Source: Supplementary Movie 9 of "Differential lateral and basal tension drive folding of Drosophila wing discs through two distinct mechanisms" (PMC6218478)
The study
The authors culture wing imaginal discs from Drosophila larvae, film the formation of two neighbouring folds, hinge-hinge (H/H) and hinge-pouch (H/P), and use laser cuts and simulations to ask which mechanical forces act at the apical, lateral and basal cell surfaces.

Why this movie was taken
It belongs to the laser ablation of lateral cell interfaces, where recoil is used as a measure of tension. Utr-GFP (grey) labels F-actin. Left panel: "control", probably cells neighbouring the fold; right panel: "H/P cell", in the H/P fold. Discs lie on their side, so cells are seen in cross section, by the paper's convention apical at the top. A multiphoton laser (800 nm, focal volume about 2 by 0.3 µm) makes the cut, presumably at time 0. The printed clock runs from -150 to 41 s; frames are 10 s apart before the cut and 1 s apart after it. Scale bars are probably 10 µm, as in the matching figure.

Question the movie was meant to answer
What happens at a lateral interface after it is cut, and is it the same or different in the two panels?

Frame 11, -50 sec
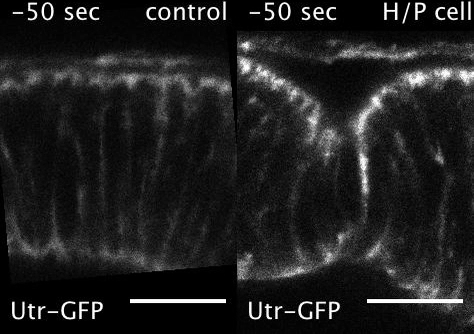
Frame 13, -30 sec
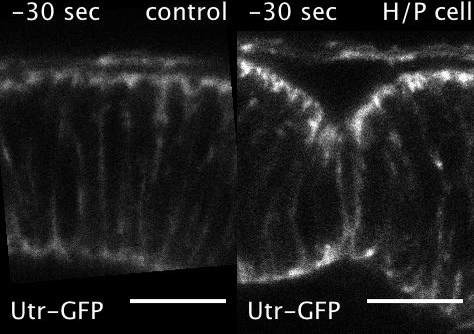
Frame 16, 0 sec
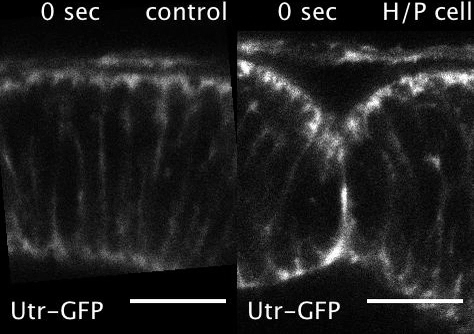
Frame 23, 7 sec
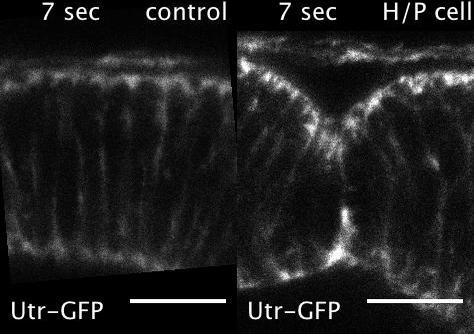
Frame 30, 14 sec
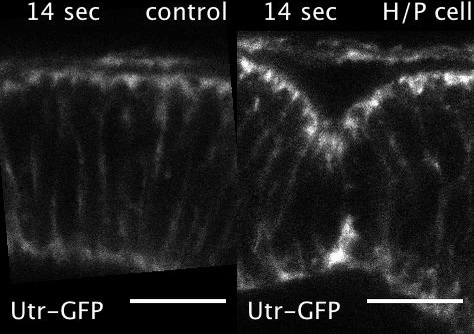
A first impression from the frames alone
F-actin was already moving basally before the cut, at a speed close to the later recoil. Seen: the upper edge of the dense stretch moves toward the base by very roughly 1.5 µm between -10 and 0 s. It creeps about another 0.7 µm by 4 s, all before any gap opens. That is about 0.15-0.2 µm/s, against about 0.3 µm/s early after the cut and 0.2 falling to 0.1 µm/s later. Inference: lateral actin may flow basally or contract toward a basal anchor, so the slower part of the apparent recoil could be this flow continuing without resistance. Only the speed above this baseline, mainly in the first 1-2 s, would then report released tension. A sliding section or selective local assembly could also move the edge. My notes mentioned the creep but did not subtract it.

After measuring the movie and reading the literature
Fold-cell actin slides basally before laser cut
In one filmed cut of a fold cell in a fly wing disc, a dense band of actin on the cell's side wall was already sliding towards the cell base at about 0.15 micrometres per second, slower than the snap after the cut and in line with an actin flow the authors already describe.

One H/P interface is cut in this movie, so everything about the cut is 1 of 1. No photomark or volume recording exists; transport, assembly and mechanism stay inferred.

The side-wall actin of this cell was not at rest when the laser struck. The cut falls between clock 4 and 5 s, leaving five uncut frames one second apart. In them the dense actin slides basally by 0.57 µm, at 0.139-0.154 µm/s across three thresholds and 0.134-0.148 µm/s relative to the base, with signal nearly constant. Reference regions shift by at most 0.16 µm. One cruder estimate has the base itself drifting at 0.038 µm/s, so some of the speed may be shared. The earlier interval, -10 to 0 s, is weaker than the first reader assumed: signal rises 25%, and cleft and left lateral lines also shift basally by 0.65-0.78 µm.

In an uncut H/P cell, Movie 6a, 1 of 2 interfaces shows a basal sweep, at about 0.08 µm/s. Movies 7, 8 and 6c are too slow and coarse to follow single interfaces, so I did not test absence in H/H.

Does the flow explain the slow recoil? The measurements speak against a large share. After a 1.15 µm first-second jump the lip slows from 0.24 to 0.13, 0.09 and 0.07 µm/s. The 9-14 s speed matches the pre-cut speed, but only in passing. A plain exponential fits; a constant flow term fits far worse, and a decaying one brings no gain, though it cannot be excluded. Actin on the cleft side moves apically by 0.25-0.5 µm, which a basal flow would not produce. Tension was released.

The paper holds most of this. It names F-actin flow at H/P lateral interfaces, shows a basal sweep in Fig. 6c, and told reviewers that recoil is strong only during lateral F-actin flow. Its supplement chose the first second of recoil to avoid slower cytoskeletal rearrangements, which is close to the first reader's caveat. Supplementary Fig. 7 shows weaker fluctuation in H/H cells. What remains is a pre-cut speed beside a recoil for one interface. If it held in all 15 cuts, untested, it could take at most a third of the mean 0.46 µm/s first-second recoil, and neighbours at 0.02 would still differ. Checking pre-cut motion is already in a protocol, PMC10366990. This is a small quantitative note, not a discovery.

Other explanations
1. Section sliding or tissue movement: about 10% for 0-4 s, about 50% as a large part of -10 to 0 s. For: cleft and left lateral lines shift 0.65-0.78 µm in that interval; before -20 s the bright stretch lies on another line of the section. Against for 0-4 s: reference patches shift at most 0.16 µm at constant signal.
2. Travelling assembly and disassembly instead of transport: about 30%, overlaps the best explanation. For: +25% signal before 0 s. Against: constant signal and translation over 0-4 s. Not separable without a photomark.
3. Shortening or basal drift of the whole cell: minor. For: base centroid 0.038 µm/s, cleft actin up to 0.16 µm. Against: stretch speed relative to the base is still 0.134-0.148 µm/s.
4. Laser or rapid-imaging effect: under 5%; motion precedes the red bar, but 1 s imaging begins at 0 s.
5. Display artefact or saturation: under 5%; no duplicate frames, stable saturated-pixel count.

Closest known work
PMC6218478 (source, opened): nearest. Same flow, same kind of cell, same cut, and the caveat about slow recoil. What is left: a pre-cut speed for one interface set beside its recoil. PMC10366990 (opened): recoil protocol using PIV between two pre-cut frames as negative control in Utrophin-GFP cells; same check, different tissue, no lateral flow. PMC4958320 (search opening only): tension-driven cortical flow at cellularization furrows. PMC6658619 (search opening only): apico-basal actomyosin tether in fly leg folding.

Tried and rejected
Constant flow continuing after the cut: rejected by fit. Decaying flow: no gain over a plain exponential. Using -10 to 0 s as flow evidence: withdrawn, because cleft and left lateral lines move too. Whole-tissue drift over 0-4 s: rejected. First fit from row 160 caught cleft signal; redone. Apical-going band in Movie 6a: not supported by tracking. Movie 9 before -20 s: not traceable as one interface.

